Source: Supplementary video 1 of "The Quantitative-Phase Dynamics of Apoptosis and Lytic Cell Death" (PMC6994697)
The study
The authors film cultured human prostate cell lines treated with toxic compounds, using label-free quantitative phase imaging, and ask whether cell shape, dry mass and their changes over time can be used to detect death and its type.

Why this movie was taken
It is an example of one DU-145 prostate cancer cell (centre of the image) exposed to 0.1 µM doxorubicin, with parts of neighbouring cells at the edges. Right panel: quantitative phase image, 10x objective; grey level reports dry mass density (brighter is more mass per area; bar 0 to 3.5 pg/µm²). No fluorescence is shown. Left panel: plots over about 40 h of the cell's mass, area, density, circularity and Cell Dynamic Score (CDS, how much the cell's pixel values change between consecutive frames); a red vertical line marks one annotated time. The label gives 3 min per imaging frame; the file may contain repeated frames, so its exact time span is unsure. Scale bar 10 µm.

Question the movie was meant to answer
How do the cell's shape, mass distribution and activity change over time under the drug?

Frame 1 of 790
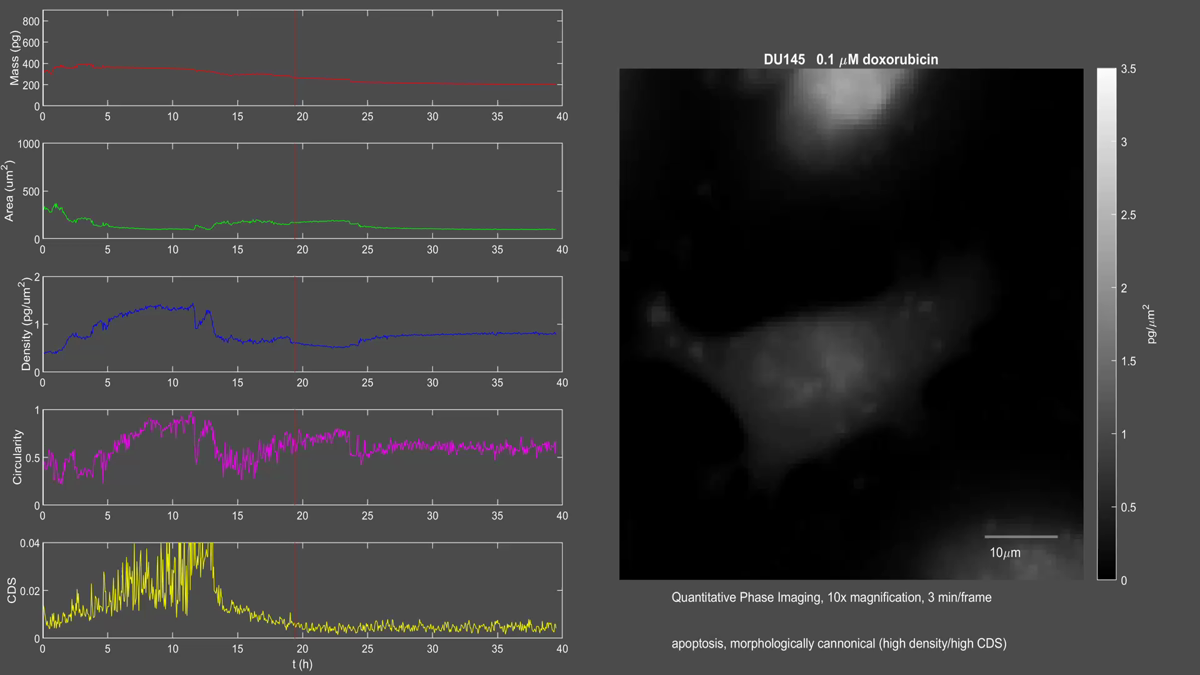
The central DU-145 cell is still alive, attached and spread on its substrate. DU-145 is an adherent prostate carcinoma line, and such cells hold this shape by balancing actomyosin tension against integrin adhesions. Here the thick body, probably containing the nucleus, tapers into thin processes, one ending in a small dense knob. The contrast is dry mass, mostly protein, so the dim, low-density body means its material is spread thinly over a wide footprint. Brighter patches within it may be nucleoli and the small granules organelles or vesicles, but without labels this is a guess.

Doxorubicin intercalates into DNA and poisons topoisomerase II, leaving double-strand breaks. In other work this damage can trigger mitochondrial release of cytochrome c and caspase activation. DU-145 carries mutant p53 and is reported to lack Bax, so the route here may not be the textbook one. The experiment asks whether death shows in shape, mass and motion alone.

The plotted traces start with low density, low circularity and low CDS, fitting a flat, irregular, fairly quiet cell. They cover the full record, and the authors label its outcome canonical apoptosis, but this frame shows no shrinkage or blebbing. The much denser neighbour is thicker or more rounded; whether it is dividing, loosely attached or dying cannot be told.

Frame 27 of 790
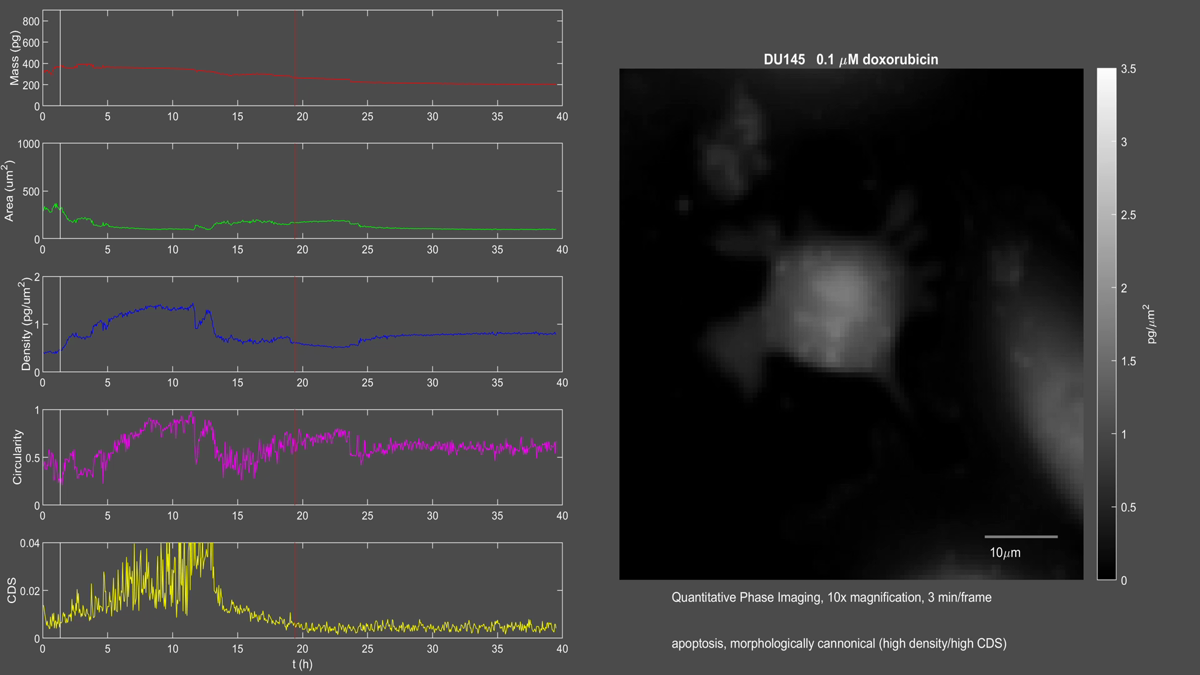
The DU-145 cell is pulling its spread body into a thicker, more compact shape while still gripping the substrate. Its long knob-ended process shortens and is gone, and the broad body gathers into a rounded polygon with a much denser centre. The mass trace rises by about 15%, from roughly 320 to 370 pg, at around 1 h. That is too fast for growth, so the cell is probably drawing thin edge material that was barely detected into a thicker body that is measured fully. The area trace has only just begun to fall, because thin arms still widen the outline.

Actomyosin tension probably now exceeds adhesion in places, drawing the cortex inward. Yet the cell still puts out fingers and thin paddle-like lobes, which probably contain actin. These keep circularity low, and with the low CDS they argue against full apoptotic blebbing.

This may be the first step toward death, but a migrating cell reshaping itself or partial rounding before mitosis could look similar. DNA damage acting this soon would be early, unless the drug was added well before filming. The neighbours' changing positions suggest that cells are moving, or that the view follows the central cell.

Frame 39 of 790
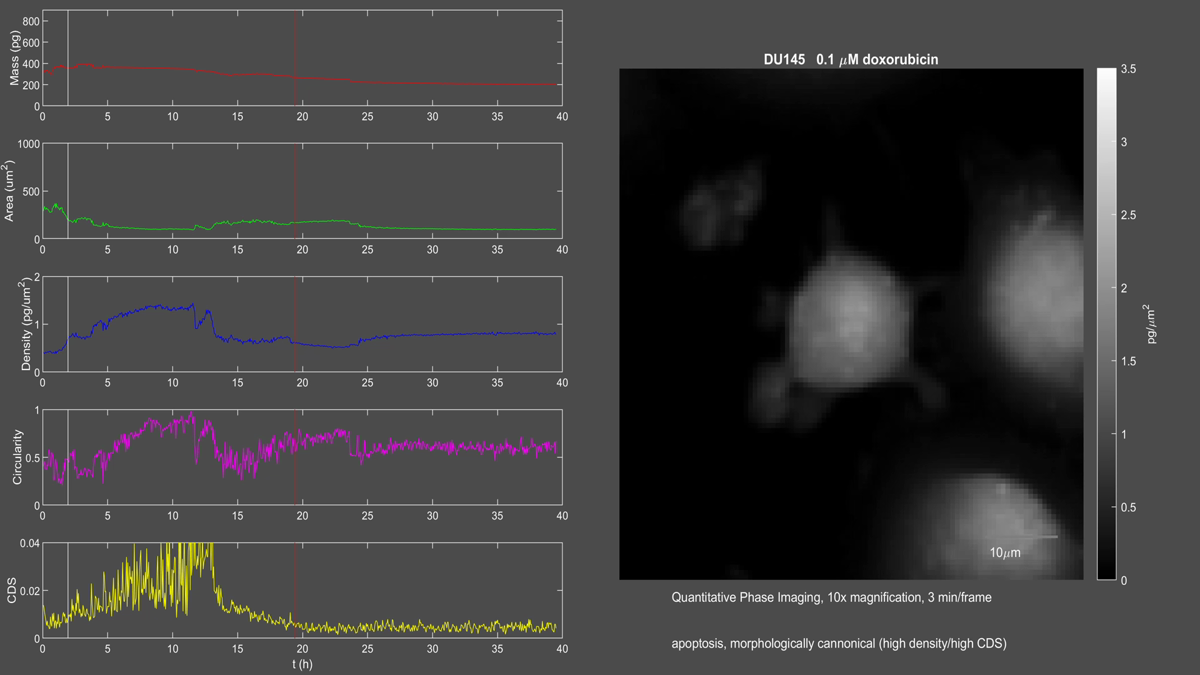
The DU-145 cell continues to round up, and its body is now a smooth, compact disc about 17 µm across instead of a taut polygon. By about 2 h the area trace has dropped and density has risen while mass stays nearly level, supporting the earlier reading that the cell is thickening, not growing.

Its edge retracts unevenly. The two broad, thin lobes on one flank are lost first, then a thicker lobe forms at that side's lower corner, is drawn in and ends as rounded knobs, all within about half an hour. Cortical contraction pushing cytoplasm into weakly supported edge could produce this, but at 3 min sampling blebs cannot be told from actin-filled protrusions. The remaining fingers probably still tether the cell, keeping circularity moderate.

CDS stays low, so vigorous blebbing has not begun. Continued rounding still fits mitotic entry or pre-death detachment. One neighbour also changes from elongated to rounded within minutes, so such rounding may not be unique to this cell.

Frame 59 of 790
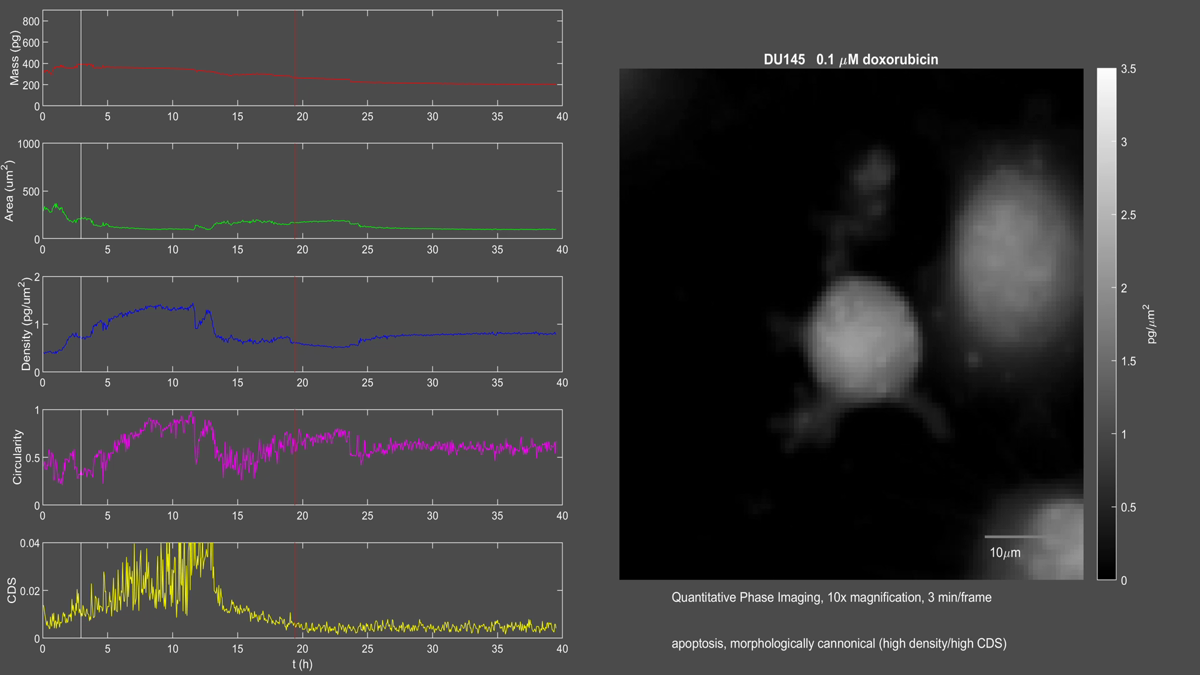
The DU-145 cell pauses in its contraction: the body stays a compact, smooth disc while its margin keeps remodelling. By about 3 h, area and density have levelled off, so cortical tension is probably balanced by the remaining attachments. Two lower processes persist with a concave edge between them, the shape expected where a contractile cortex is strung between anchors. The lobe on one of these repeatedly splits into fingers and re-forms, and side processes extend and retract, suggesting active actin turnover in a living cell. Low circularity reflects these arms, not a return to a flat body.

The upper process lengthens as a small, knobbly, low-density body moves above it, and the two then appear joined. That body may be a cell fragment, and the link could be adhesion or mere overlap; if the segmentation included it, it could also slightly inflate mass and area.

CDS has risen only slightly and the body surface shows no blebbing. Nothing here resembles division, but mitosis cannot be excluded without a DNA label.

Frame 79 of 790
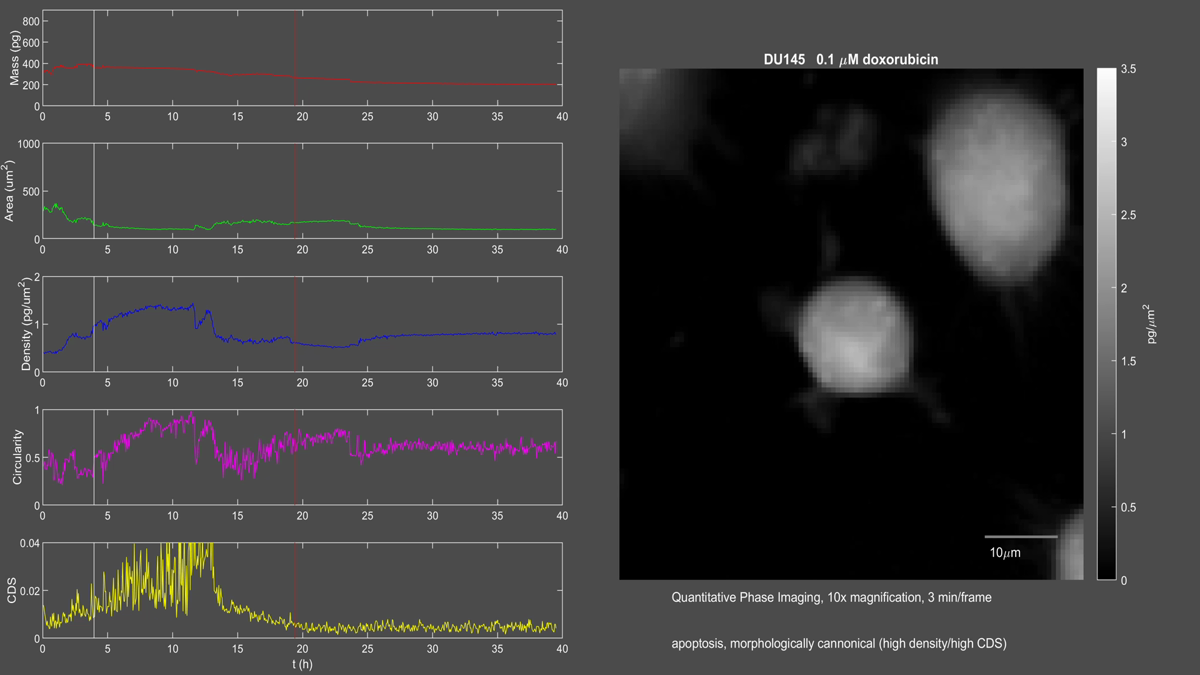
The DU-145 cell is now giving up its outlying contacts more than shrinking its body. The lower arms shorten and thin, and the upper process loses its visible link to the low-density body, which changes from a compact clump to two loose lobes. The main body stays about 16 µm wide, so much of the drop in the area trace, and part of the density rise, probably comes from thin processes leaving the measured outline. The slight dip in mass fits the earlier suspicion that the attached body inflated it.

Material is also piling up within the cell: its lower centre becomes denser, while the edge between the two lower arms flattens, as if cortical tension were still pulling against those anchors. A condensing nucleus or local thickening could explain the dense region.

The large neighbour also draws in its diffuse margin, leaving fine strands like retraction fibres. Contraction alone therefore does not identify death, and the central cell shows no clear blebbing yet.

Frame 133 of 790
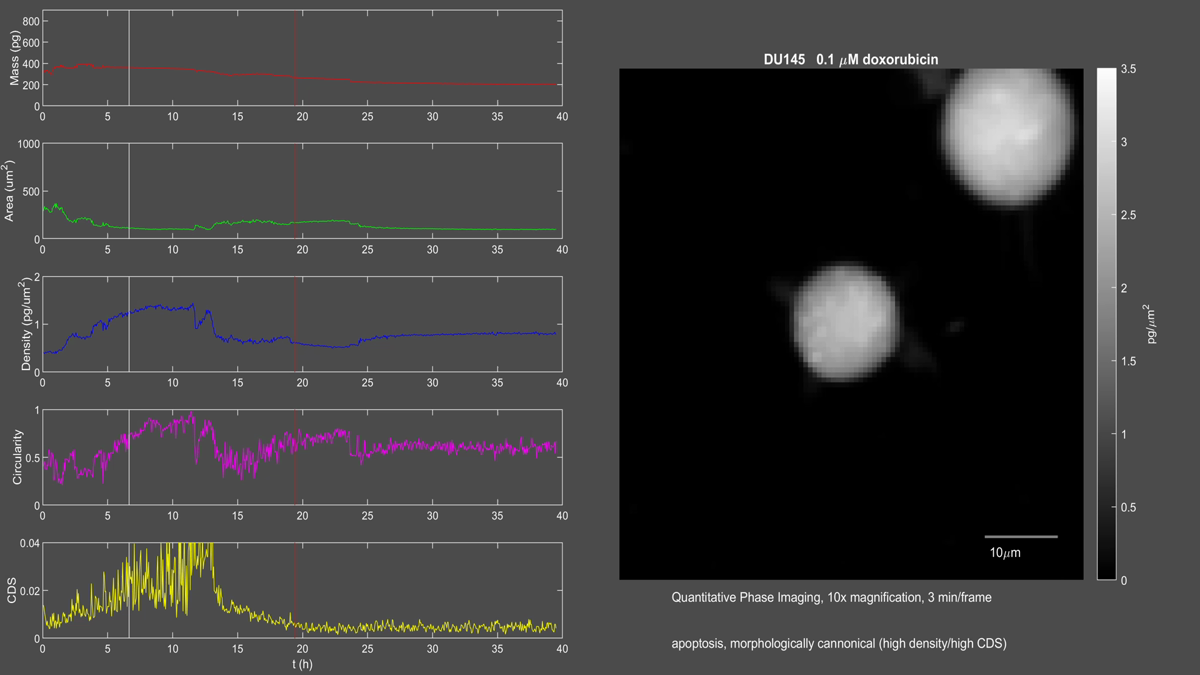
The DU-145 cell has completed most of its rounding and now holds on by only a few faint tethers. Its upper process thins to a strand and disappears and one lower arm shrinks to a stub, while the body narrows only slightly, to about 15 µm. Area falls and density climbs while mass stays nearly level to about 6.7 h. The cell is therefore still compacting with no clear sign of lysis, although losing thin arms from the outline again contributes. Circularity rises for the same reason.

The dense lower patch spreads into a finely granular body with small dense spots that come and go, which weakens the idea of a stably condensing nucleus. CDS is higher and spikier though the margin stays smooth, so the activity probably comes from moving contents, surface ripples or a loosely held cell wobbling.

The cell has stayed compact for over four hours without cleaving, making normal mitosis less likely, though mitotic arrest remains possible. The large neighbour also rounds and densifies, leaving strands like retraction fibres.

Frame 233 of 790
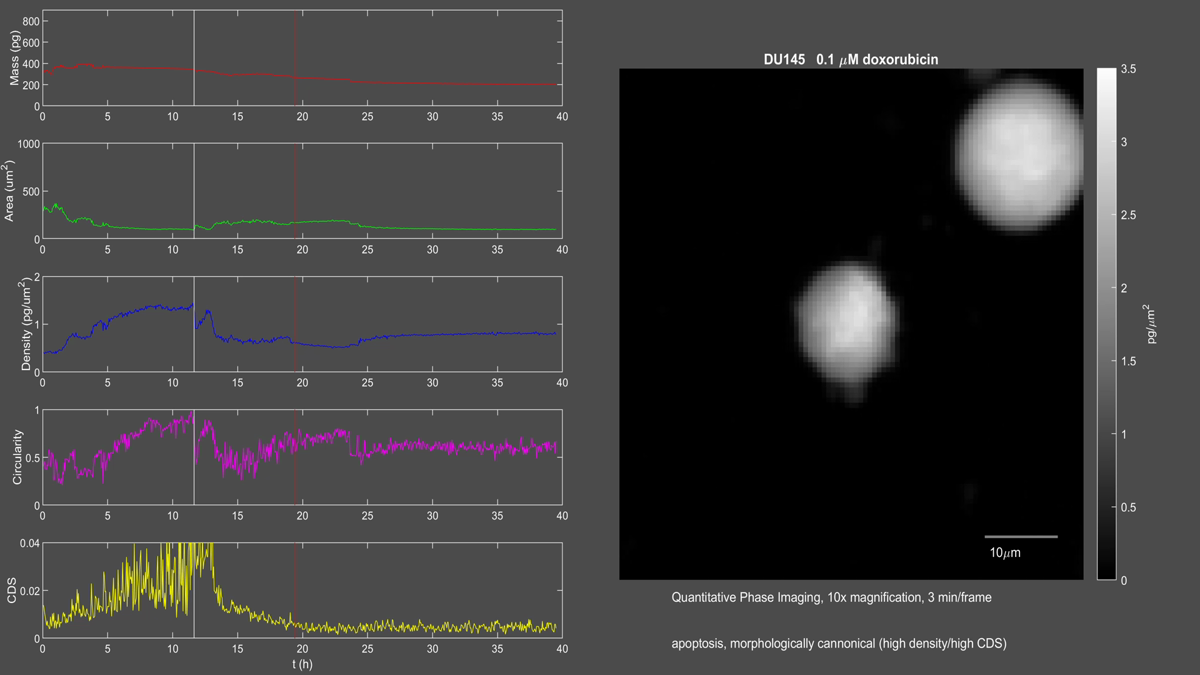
The DU-145 cell holds itself as a compact ball for several more hours, and its smooth edge then begins to break into lobes, probably the onset of apoptotic blebbing. Up to about 11 h the body stays round with a few thin tethers, density plateaus near 1.4 pg/µm² and mass declines only slightly, arguing against membrane rupture.

By 11.6 h a low-density knob bulges from the lower pole and a shoulder from one flank, around a denser core. Area steps up and density and circularity drop sharply at about this time, as expected if thin lobes widen the outline while mass is conserved. CDS had already been spiking off scale, so internal movement or wobbling probably preceded the visible lobes.

In other cells, caspase-cleaved ROCK1 drives actomyosin contraction that detaches membrane from cortex and forms blebs; whether that acts here is a guess. No cleavage furrow appears, and the long rounding further weakens normal mitosis. The neighbour stays round without lobes, so rounding alone does not commit a cell to this step.

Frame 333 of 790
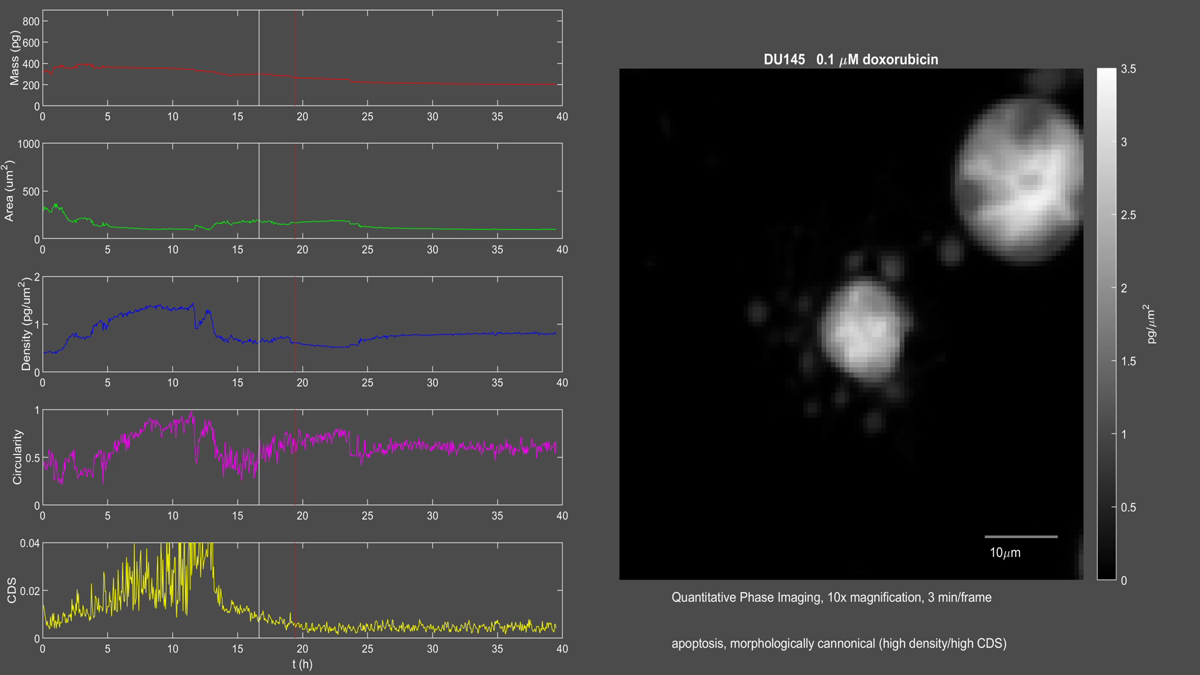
The DU-145 cell blebs violently, gathers itself once more, then breaks up and falls quiet, confirming that the first lobes began apoptotic blebbing. From about 11.7 h lobes shoot out on several sides, one on a thin stalk, and look different in almost every frame. Most are then drawn back: by about 12.7 h the core is denser and density has recovered from about 0.9 to 1.3 pg/µm², showing that the cortex can still contract. Only then, at about 13.0–13.3 h, do the remaining knobs, mostly on one flank, split into many small low-density bodies, probably apoptotic bodies. They surround a core narrowed from about 14.5 to 12.5 µm. Faint strands radiate from it, so some fragments may still be tethered.

Area then roughly doubles and density halves although the core stays dense, so the measured outline probably includes fragments and the thin space between them. Mass falls from about 340 to 295 pg during lobing and fragmentation, then levels from about 14 h, which fits fragments escaping the outline better than continuing leakage.

CDS collapses after about 13 h. The fragments still shift, but the core barely moves, so the contractile phase has probably ended, perhaps as ATP runs out.

The neighbour now redistributes its mass into dense ridges and pale zones, possibly vacuoles or surface folds. From about 15 h it also starts to widen and dilute, so it may be taking up water, but it stays round and whole.

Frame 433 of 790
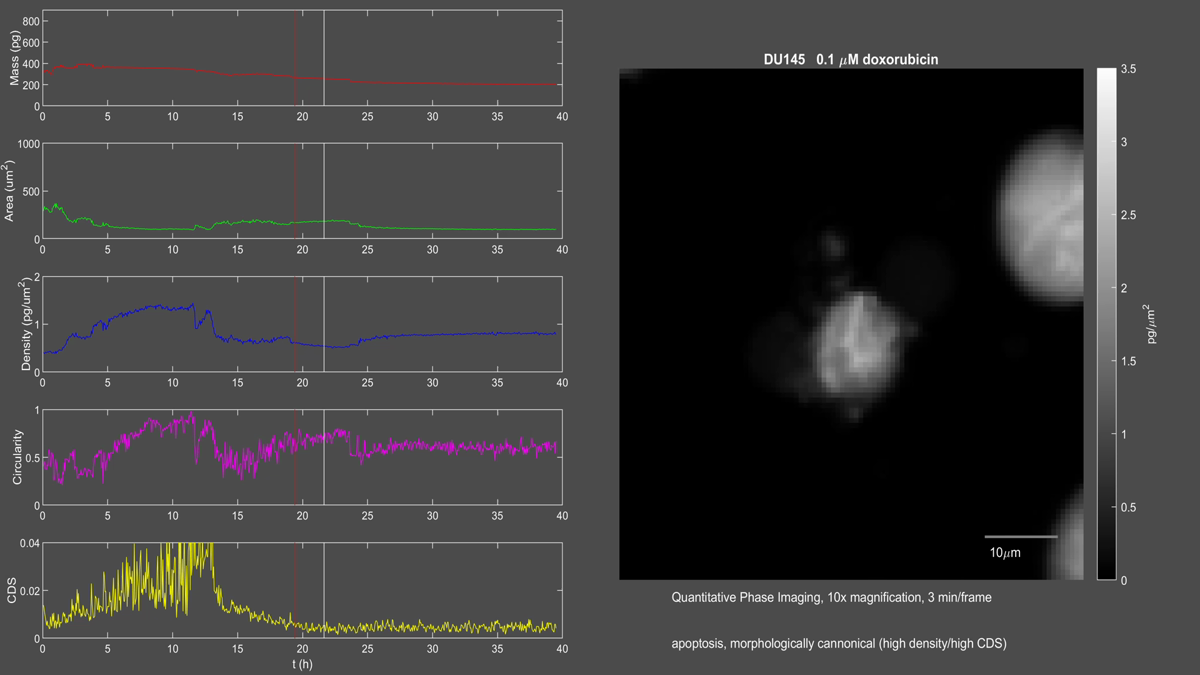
The dead cell now passes from apoptosis into secondary necrosis, with its membrane giving way and no phagocyte present to clear it. The core first swells slightly and dims between about 16.5 and 18.8 h, while small apoptotic bodies gather against it or drift off, so water is probably entering before any balloon is seen. At about 19 h smooth swellings appear on several flanks. The upper one grows from about 6 µm at 19.4 h to 10 µm at 21.7 h. Unlike the earlier lobes, it does not retract, and its low mass density falls further as it enlarges, which fits water entering and lifting membrane off the core once ion pumps lack ATP.

The authors mark membrane rupture at about 19.4 h. Mass drops by about 20 pg in the preceding half hour, and the core then stops dimming, so most soluble protein that left the core probably did so then rather than through slow leakage. In other cells, swelling activates NINJ1, which releases large molecules during secondary necrosis (PMC10657445); nothing here tests that. Mean density falls and circularity rises as the rounded balloons enter the outline. CDS stays near its floor, so the swelling looks passive.

The neighbour's pale zones fade and its contents even out while it widens to about 26 µm and dilutes. It stays round without balloons, so its slow swelling takes a different form.

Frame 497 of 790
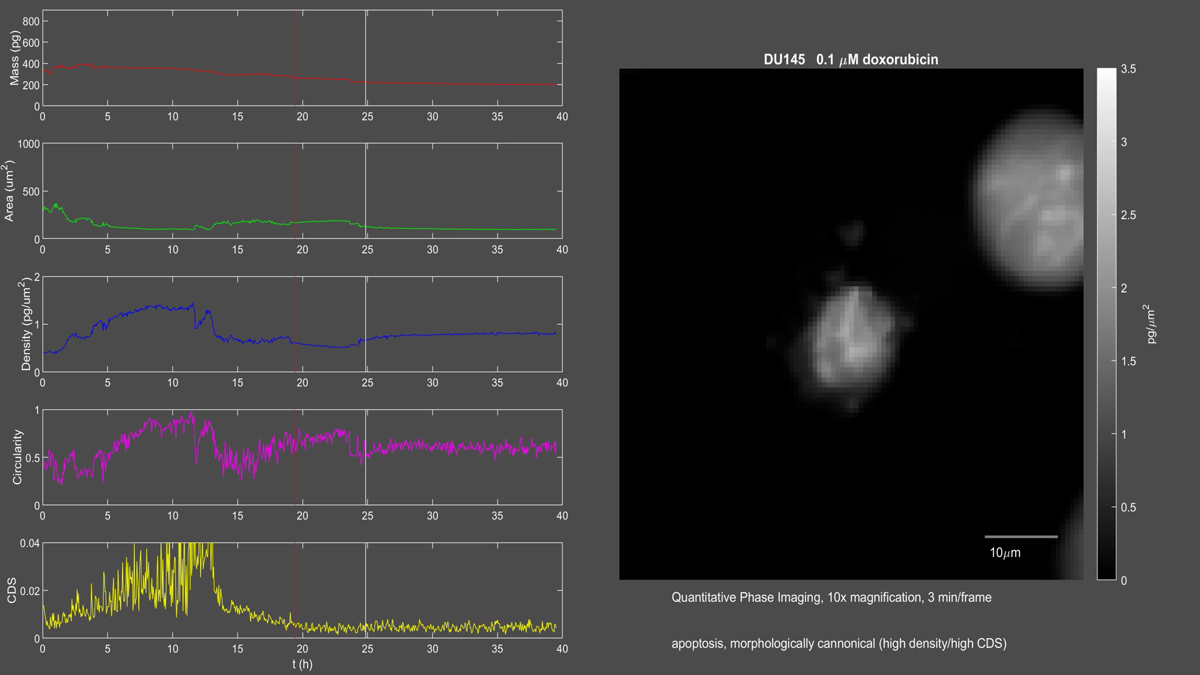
The dead cell's upper balloon keeps swelling and then suddenly empties, leaving an inert core. It widens to about 11 µm by 23.5 h as its contents dilute, then loses about two-thirds of its remaining mass density within one or two 3 min steps at about 23.6 h. The core and the other balloon dim only slightly at that moment, so the balloon's own membrane probably opened. A round ghost of about the same size lingers to 24.9 h, so the membrane was not pulled back in. The balloon on the opposite flank fades gradually and shrinks to a narrow fringe.

Mass steps down by about 20 pg at the same time, to roughly 225 pg. Area and circularity fall and density rises in the same step, mostly because the emptied balloon drops out of the measured outline, so this is not renewed condensation.

The core keeps nearly the same ridges and size, and CDS stays at its floor, so the remainder is probably poorly soluble chromatin, cytoskeleton and aggregated protein. The neighbour shifts closer and its internal dense spots rearrange as it goes on diluting, but it stays round and intact.

